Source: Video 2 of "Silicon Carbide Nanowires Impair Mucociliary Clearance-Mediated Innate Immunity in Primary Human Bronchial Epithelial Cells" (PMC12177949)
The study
The authors apply silicon- and carbon-based particles, including silicon carbide nanowires (SiC NWs), to primary human bronchial epithelial cells from a healthy donor, reconstituted on a porous membrane at the air–liquid interface (ciliated, goblet and basal cells), and examine mucus, cilia and cell responses.

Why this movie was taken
It is part of the mucociliary clearance assay. This culture received SiC NWs at 10 µg/cm² on its apical surface once a day for four days. Polystyrene microbeads, 30 µm in diameter, were then put on the apical surface as tracers of transport by cilia. Single panel, 5× objective, room temperature; 60 images at 4 frames per second, about 15 s. The small rings are presumably the beads; the paper does not explain their grey and yellow colouring. No scale bar or clock. Companion movies show a vehicle control and 50 µg/cm².

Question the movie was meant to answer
Do the beads move across the surface of the exposed culture and, if so, how fast and in what directions?

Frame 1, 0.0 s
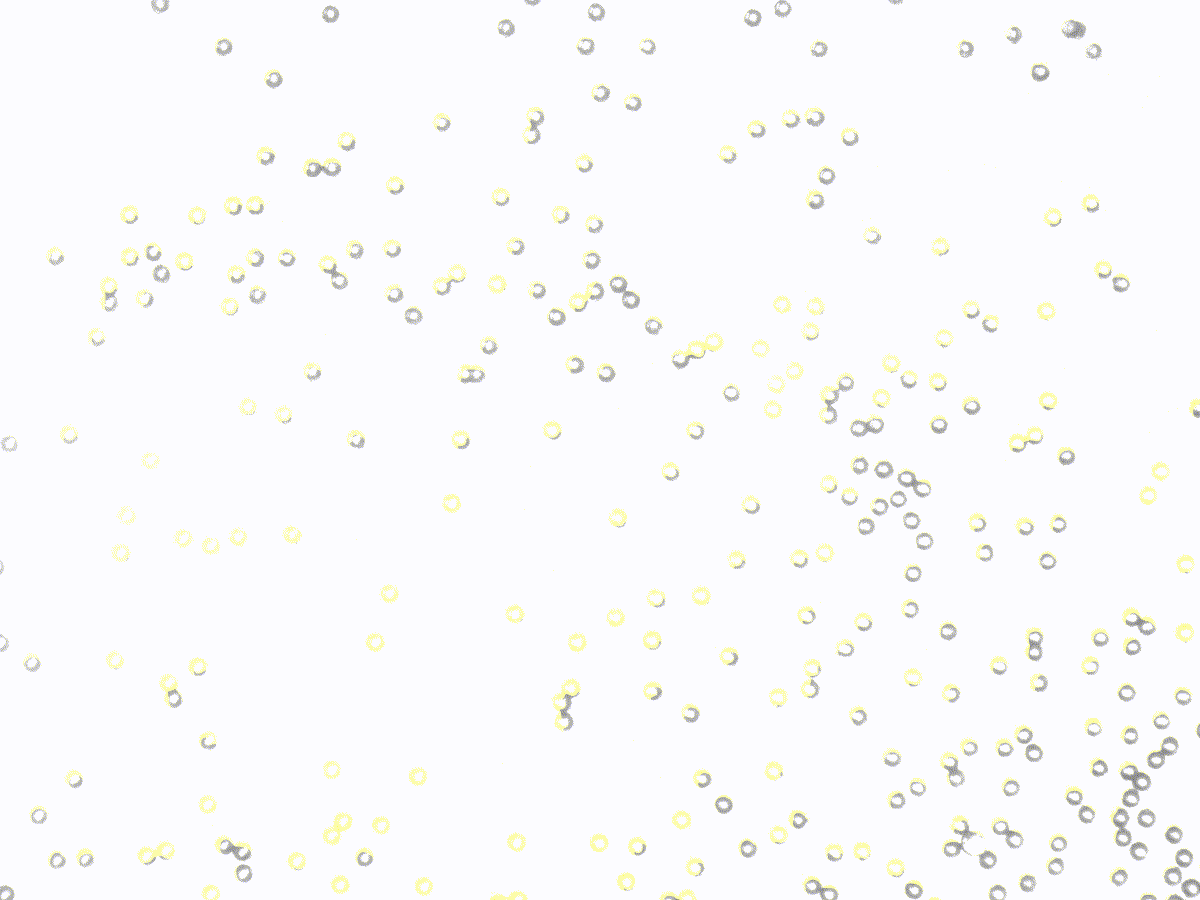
The system is a human bronchial epithelium built to clear its own surface. Basal cells renew the sheet, goblet cells secrete gel-forming mucins, and ciliated cells beat in a thin periciliary liquid. The cilia push the mucus above them during the power stroke, then bend back through the liquid. Transport over long distances requires neighbouring cells to beat in a shared direction and mucus elastic enough to carry the force.

Four daily doses of SiC nanowires could disturb this by damaging or hindering cilia, changing mucus secretion, or stiffening the mucus. Bead motion will report the net result without separating these causes. A 30 µm bead spans several cells, so each averages the drive from many cilia.

Neither cells, cilia, mucus nor nanowires can be made out here; only the beads report on the surface. Most lie singly, with some touching pairs and short chains, and they are crowded in one corner and sparse elsewhere. The epithelium has therefore not gathered them into one large raft, but the uneven spread could come from earlier transport, patchy mucus or simply how they were deposited. A single frame cannot show whether cilia are driving them. Coordinated clearance should carry neighbours along together; weak or disordered drive should leave them still, jittering or circling locally.

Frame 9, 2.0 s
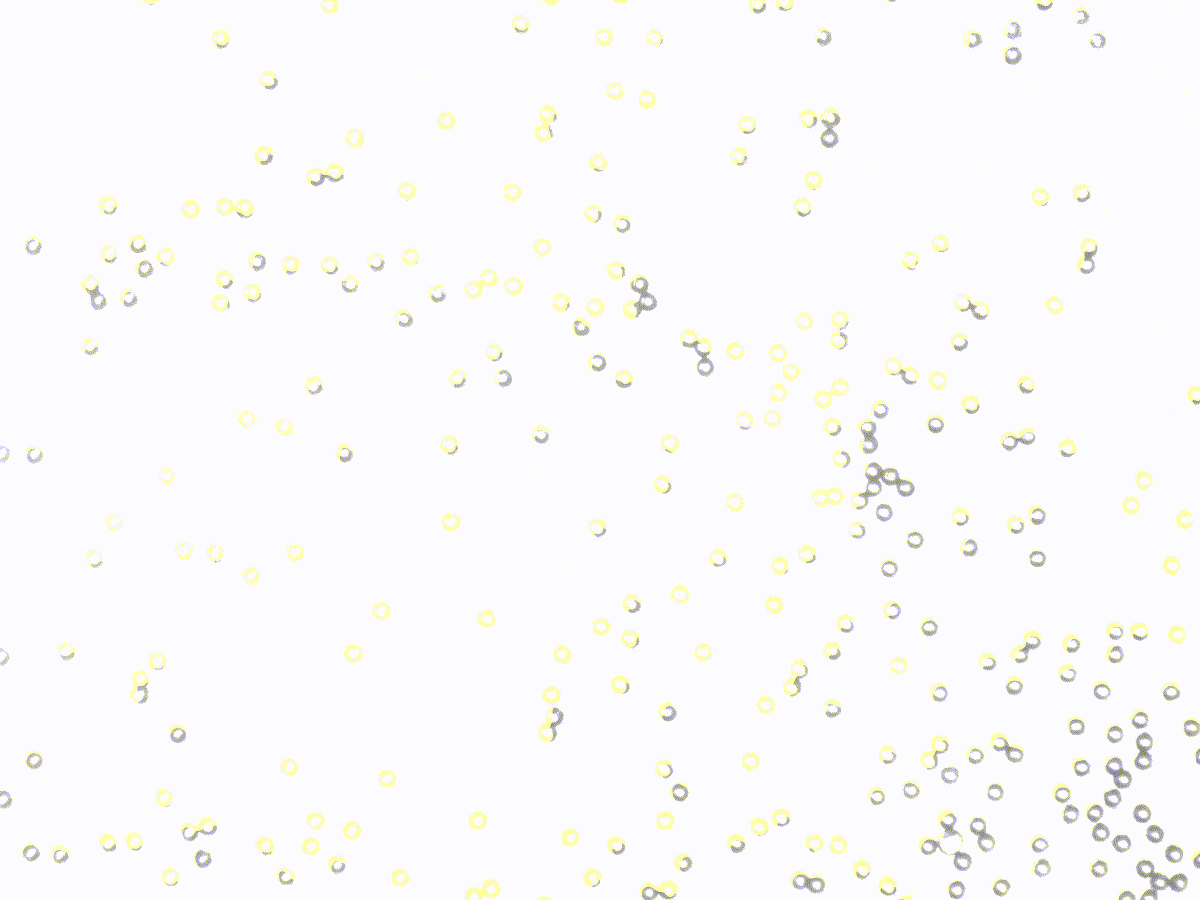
Liquid or mucus on this exposed surface is moving, probably driven by cilia, though not in a single direction. Neighbouring beads travel together, but different regions go different ways. Beads in the lower half stream toward the left edge, the fastest covering about two and a half bead diameters in 2 s, or roughly 40 µm/s. Those in the upper centre head right and slightly down at about 20 µm/s, while beads near the right edge return leftward. Opposed drift within one field rules out stage movement and argues against simple tilt-driven flow, but stirring left from adding the beads could still contribute.

Ciliary drive may be aligned over patches many cells wide, leaving shear where patches oppose. In other human bronchial cultures, including healthy ones, ciliary beat forms swirling domains from a few cells to the whole chamber (PMC5799192), so exposure cannot be blamed without the control.

Right of centre, where the opposing streams meet, a loose group of beads has closed into a touching cluster. Converging flow could pack them, and so could capillary attraction if they float at the air–liquid interface.

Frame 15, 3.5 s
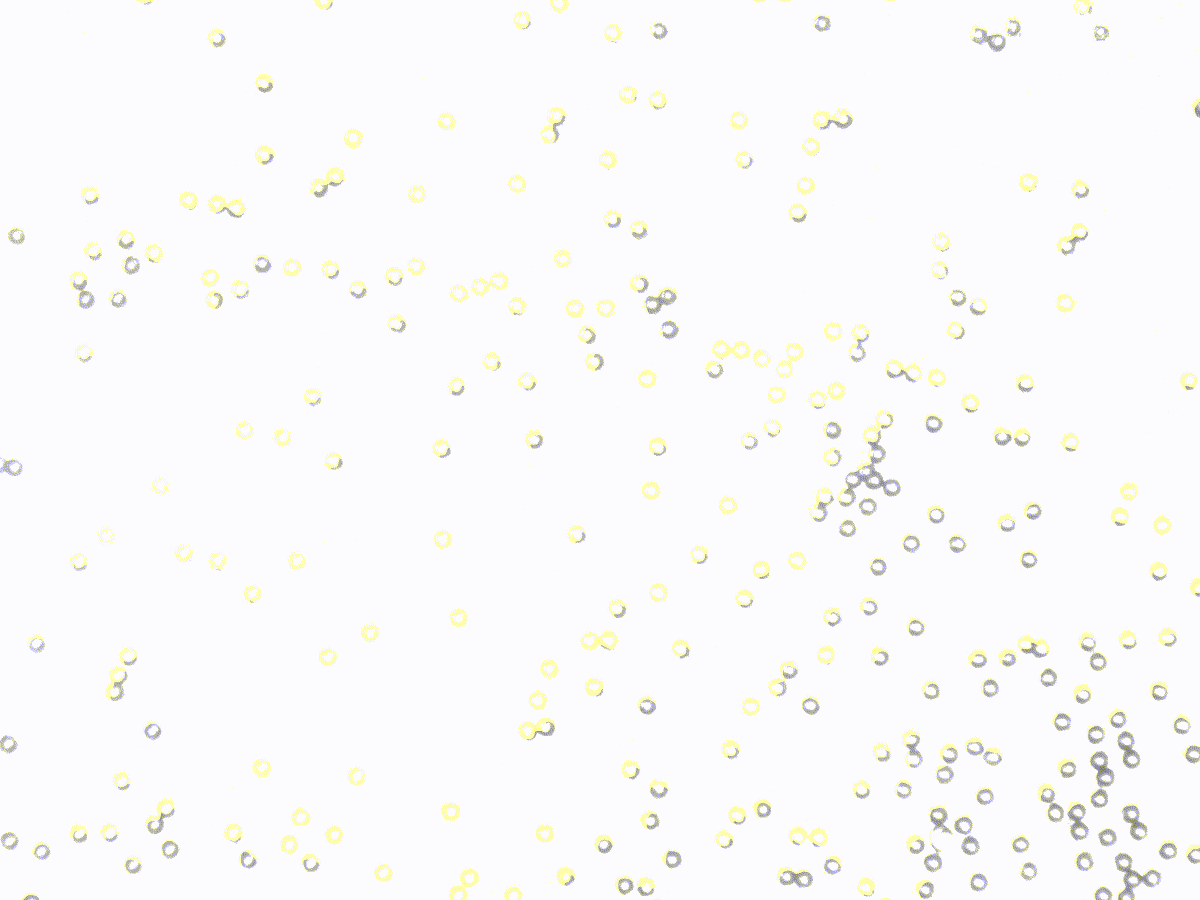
The flow is still divided, but the pattern is not fixed. At the rear of the upper-centre stream, five beads that ran right at roughly 15–35 µm/s in the first 2 s brake, and by 3.5 s the leading three have stopped and begun to creep back left. In other human bronchial cultures, ciliary beat turns by no more than about 40° in 24 h (PMC7242329), so cilia beneath probably did not reverse. More likely the balance between flows from neighbouring areas shifted, or stirring from bead addition is dying away. The lower streams have quickened, the fastest now near 50 µm/s.

Beads in the upper left hardly move, while those to one side drift left and those to the other drift right. Opposing drives may cancel there, or cilia may be weak or absent; bead motion cannot tell which.

Shear now acts on the bead groups. In the upper-centre stream, a bead trails as its two former neighbours are carried off, another triplet loses a member, and a third near the top edge splits as its lower bead goes the opposite way. Any mucus or capillary link between them was therefore too weak to resist the flow, so the surface layer is probably fluid locally rather than one stiff raft. The larger cluster holds, but its upper arm shifts right and downward while its lower beads slide left.

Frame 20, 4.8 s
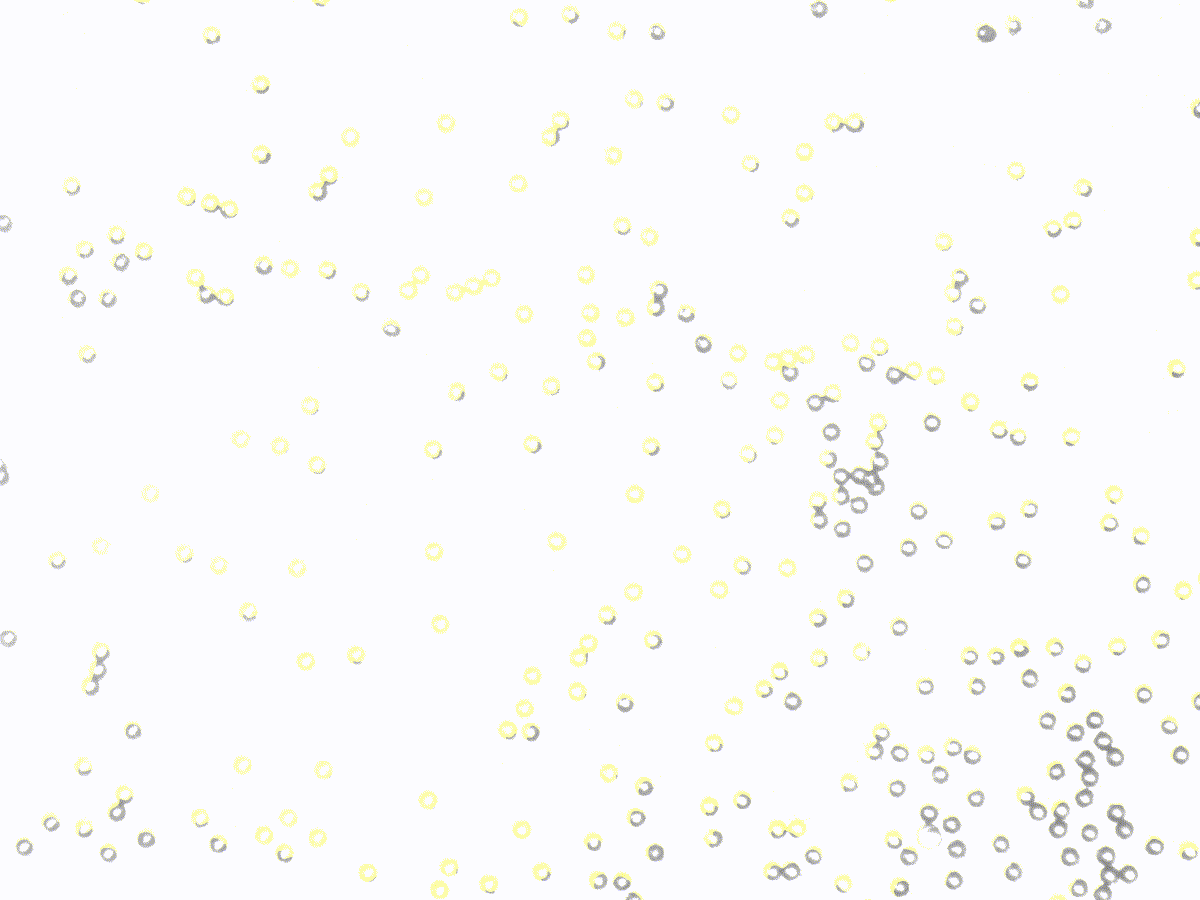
The opposing streams persist, and the surface flow visibly piles up where they meet. Rightward-moving beads upstream of the large cluster bunch together as trailing ones catch up with leaders that have almost stalled. The cluster shortens as its upper arm moves down and some of its beads slide over one another. Farther back, a loose foursome stretches apart, its front bead moving about two diameters. The velocity therefore changes over a few bead diameters, probably where flows from cells with differing beat directions or strengths meet.

Two touching pairs, near the top right and above the crowded corner, slide into almost complete overlap. Such beads must sit at different heights, so this weakens my idea that capillary attraction at the air–liquid interface gathers them. Two 30 µm beads stacked this way need a layer roughly 60 µm deep, far beyond the reach of cilia about 7 µm long, so the beads probably ride in liquid or mucus that cilia move only indirectly.

In the lower left, a pair travels steadily at roughly 50–60 µm/s, faster than anything there at 2 s, so the leftward flow is accelerating. Meanwhile beads at the rear of the upper-centre stream, having turned, now drift left at about 8 µm/s.

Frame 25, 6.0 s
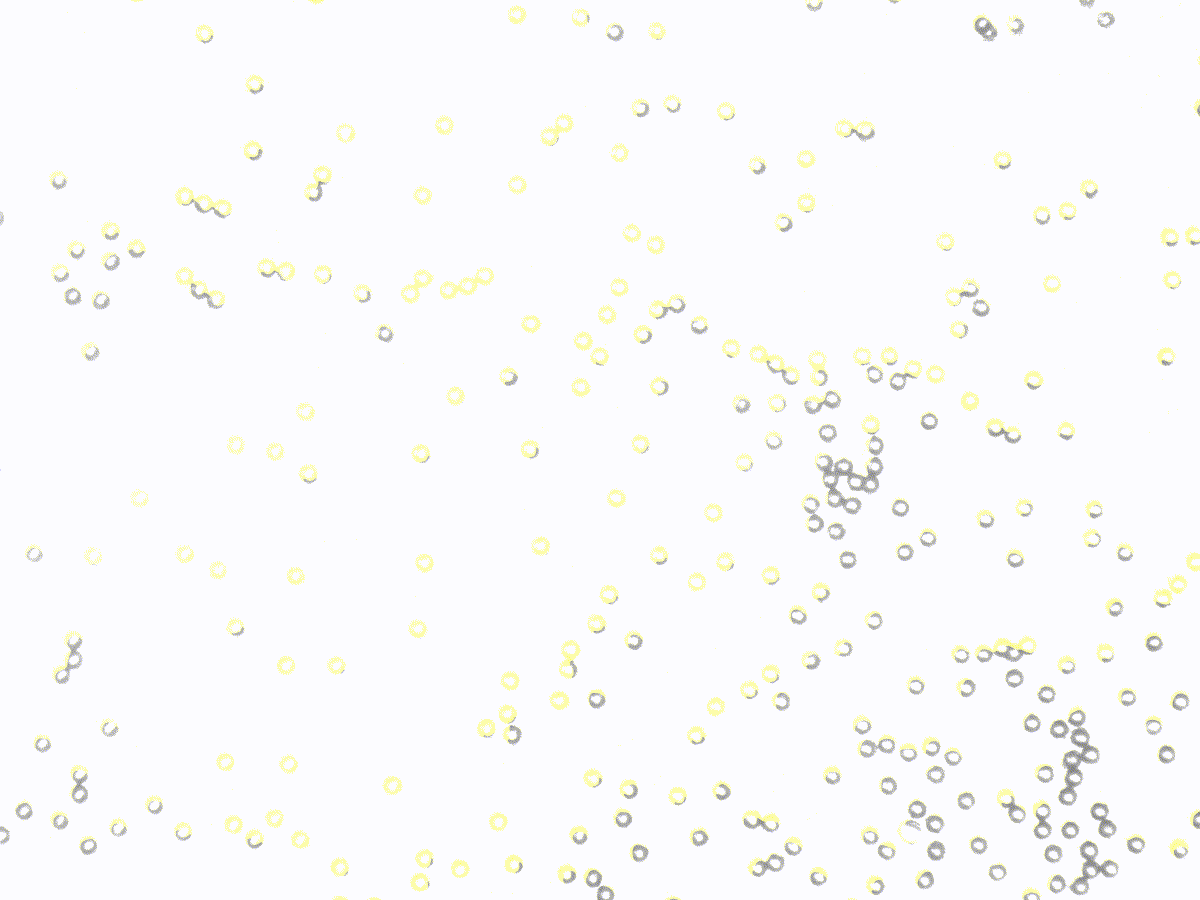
The rightward upper-centre stream is losing ground: its rear edge has retreated by roughly 200 µm since 2 s, and beads it left behind now drift left. Leftward flow below strengthens, the fastest beads in the lower left now exceeding 60 µm/s. Ciliary drive may be rising there, or an initial stirring may be fading; beads alone cannot say.

Beads also pass over one another rather than stick. Above the crowded corner, the overlapped pair parts again into two touching beads as another closes in behind. In the large cluster, beads likewise overlap for under a second and reappear side by side. This supports beads riding at different depths, with the layers moving at different speeds.

Just upstream of the cluster, a vertical pair turns clockwise to lie nearly flat as its upper bead moves rightward past a lower one that barely advances, a direct sign of local shear. Ahead of it, the leading beads still stall.

Shear is gentler elsewhere. The crowded corner slides left as a group at about 25 µm/s, ranging from 16 to 30, against about 17 at 2 s. The cells beneath probably beat in a shared direction, although mucus linking the beads could also hold the group together.

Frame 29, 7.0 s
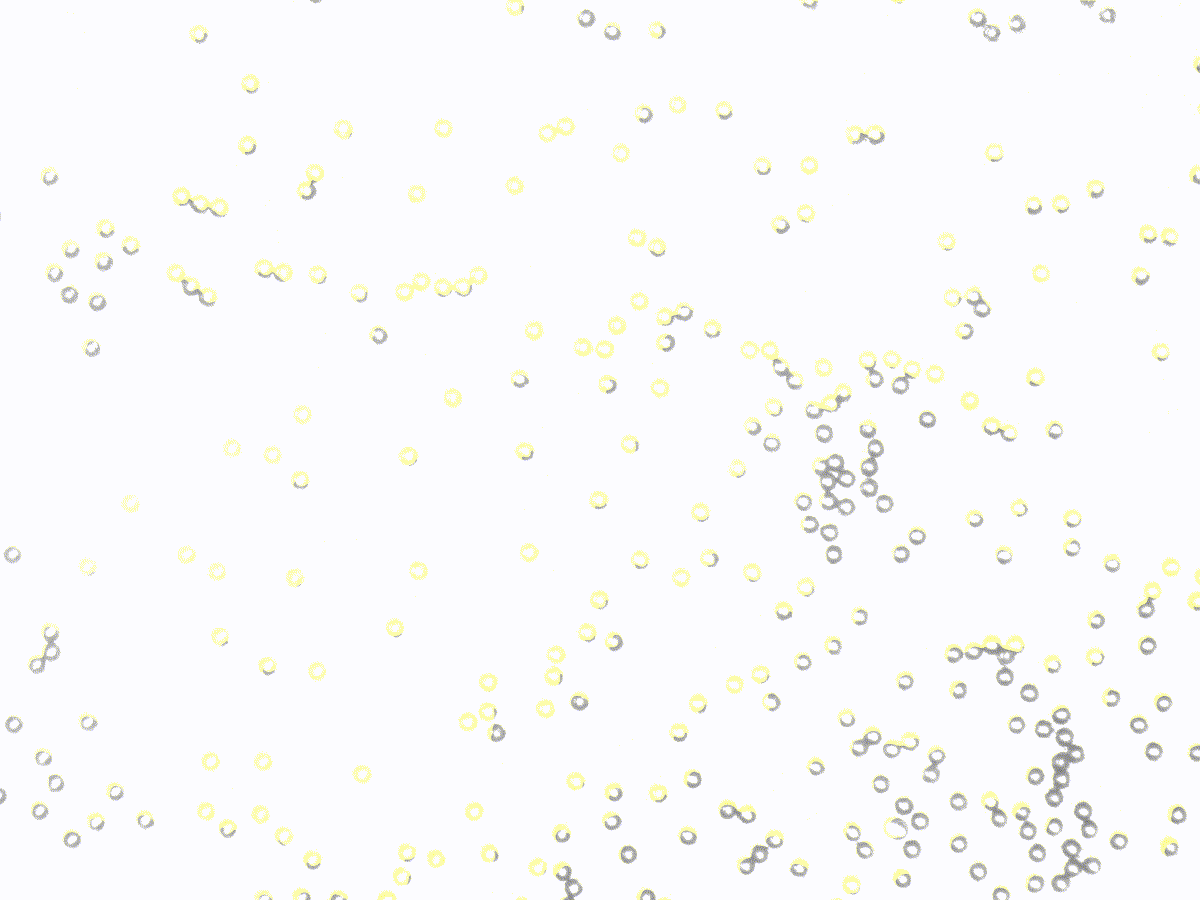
Leftward flow keeps strengthening, and where it meets the shrinking rightward stream it now pulls the large cluster apart. Near its base, a bead slips left from the bridge to the right-hand column, a gap opens by 6.8 s, and a newcomer touches the column's lower end. The cluster I said "holds" at 3.5 s is therefore a temporary gathering, renewed where streams converge rather than bound by a strong mucus gel. The stream from the upper centre still brakes there: trailing beads cover more than a bead diameter while leaders barely move.

Local speed differences also make contacts. Left of the crowded corner, faster beads catch slower ones and form touching pairs, while at the top right the overlapped pair separates again.

Transport is strongest at the lower left, where several beads cover about two diameters in 1 s, roughly 60–70 µm/s, against 40–50 µm/s in the same area at 2 s. One vertical pair parts there as its upper bead outruns the lower. Upper-left beads only creep. Transport is vigorous but patchy after dosing; only the control can say whether nanowires changed it.

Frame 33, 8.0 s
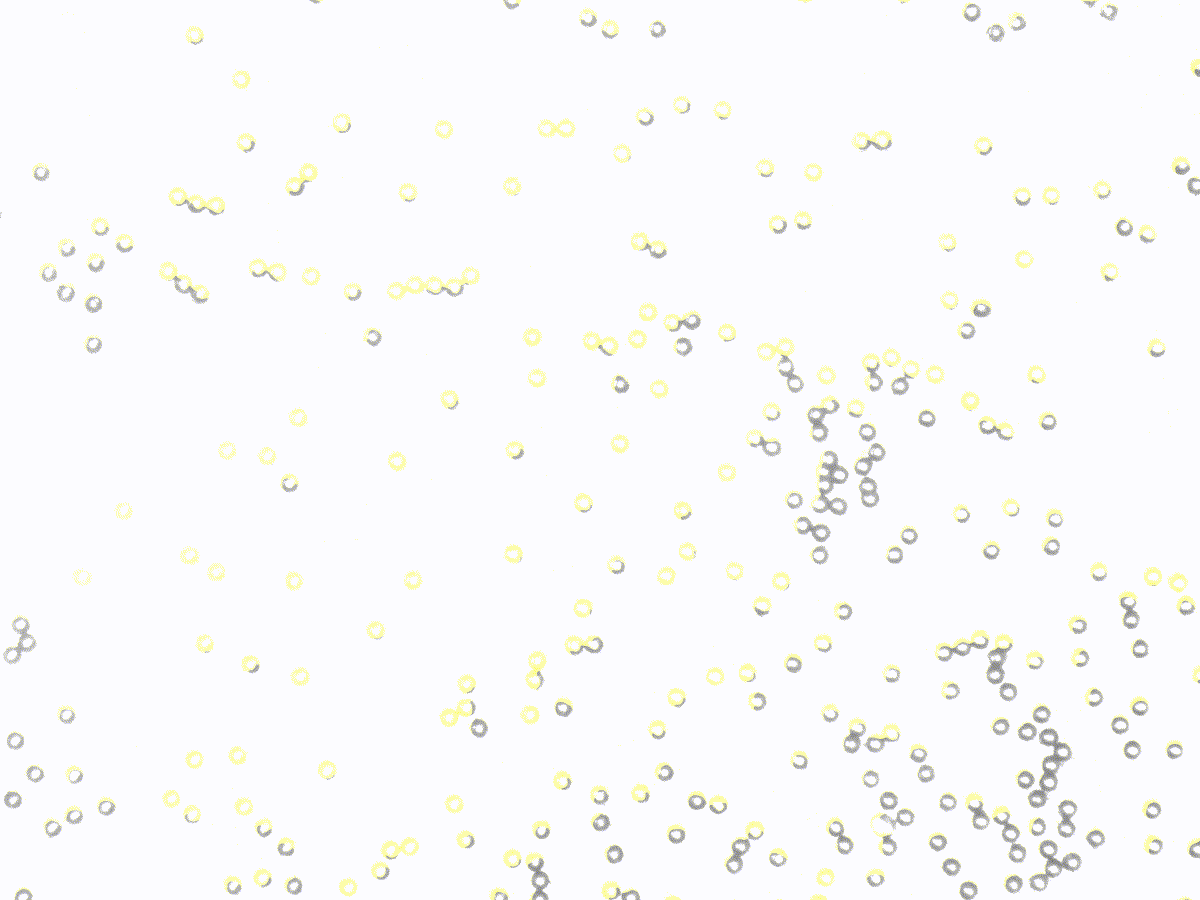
Leftward flow now reaches into the upper left and upper centre, and bead groups follow local differences in speed. Triplets and a row of five drift left almost unchanged at only about 10–15 µm/s. That row is the same group that ran right until about 3 s, so flow at this spot has reversed and is now gaining speed the other way. Uniform flow would preserve the groups without mucus bonds, although weak adhesion could also help.

At the convergence zone, the upper arm of the large cluster loses its front bead, which slips right and downward as the two behind stall. The newcomer that touched the right column now slides left into overlap with it, and lower beads keep edging left. Another pair, farther up and to the right, also overlaps, again suggesting different depths.

In the crowded corner, beads behind move left at about 30 µm/s and gain on an arc ahead moving at nearly 20. Ciliary drive there probably shares a direction but varies in strength, or mucus drag varies. The corner as a whole now moves nearly twice as fast as at 2 s. The lower left remains fastest, at roughly 70 µm/s.

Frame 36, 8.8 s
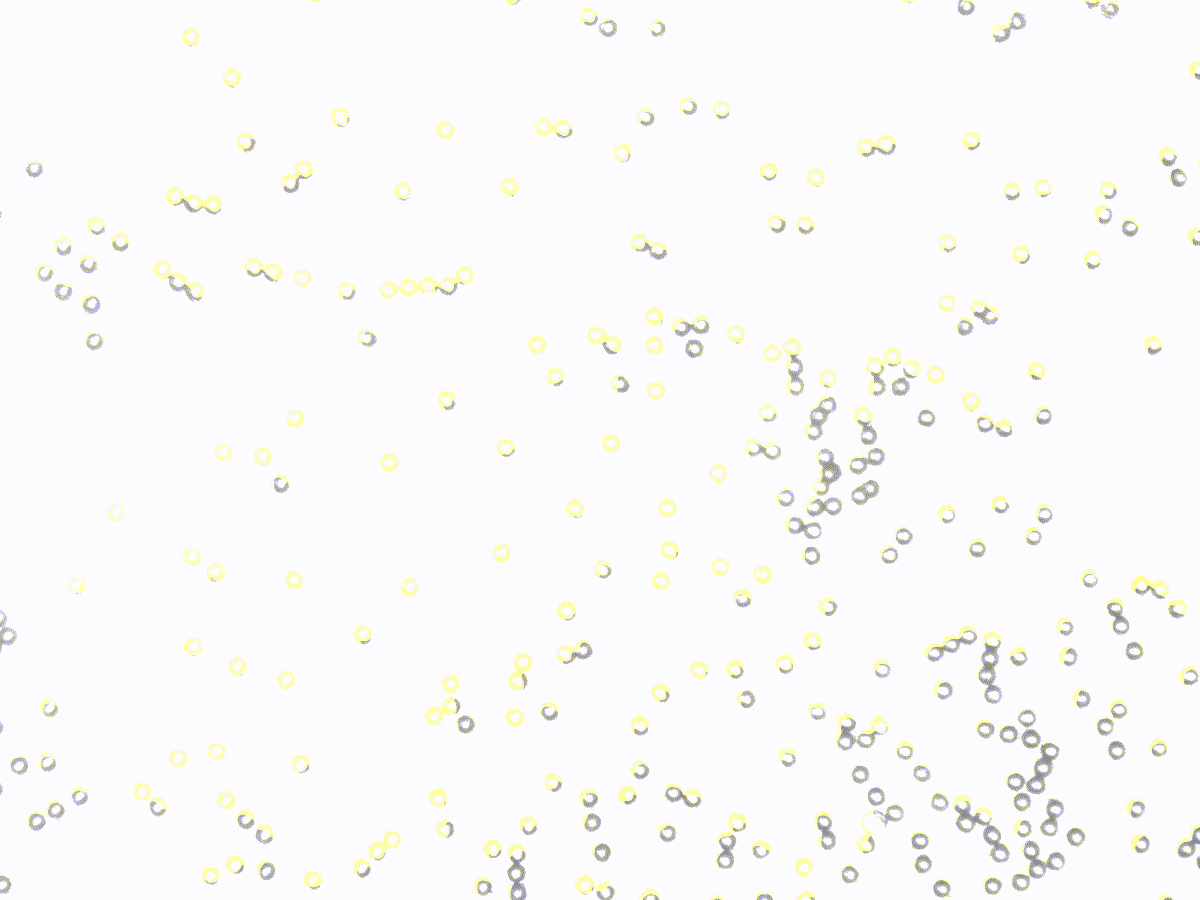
Leftward flow continues to rise in the lower half, and its gradients are clearest on the left. Three beads there have almost stopped, although at the start they drifted toward the lower left at about 5–15 µm/s; about 140 µm below, others move left at roughly 27 µm/s, and the fastest in the lower left reach just over 70. This gradient could reflect cells whose beat is stronger or better aligned in the lower left. Because the three beads slowed as the flow around them changed, a zone where flows now cancel is as likely as weak cilia or stickier mucus.

Opposed flow also turns beads at the large cluster. In its right column, the overlapped pair rotates clockwise from vertical toward horizontal, its upper bead edging right and its lower bead left, as expected between the rightward and leftward streams. In the left column, another bead slides into overlap with its neighbour, so the columns are still rearranging.

Near the top right, the overlapped pair separates again, while near the right edge a trailing bead catches its leader and forms a touching pair. Contacts therefore remain short-lived.

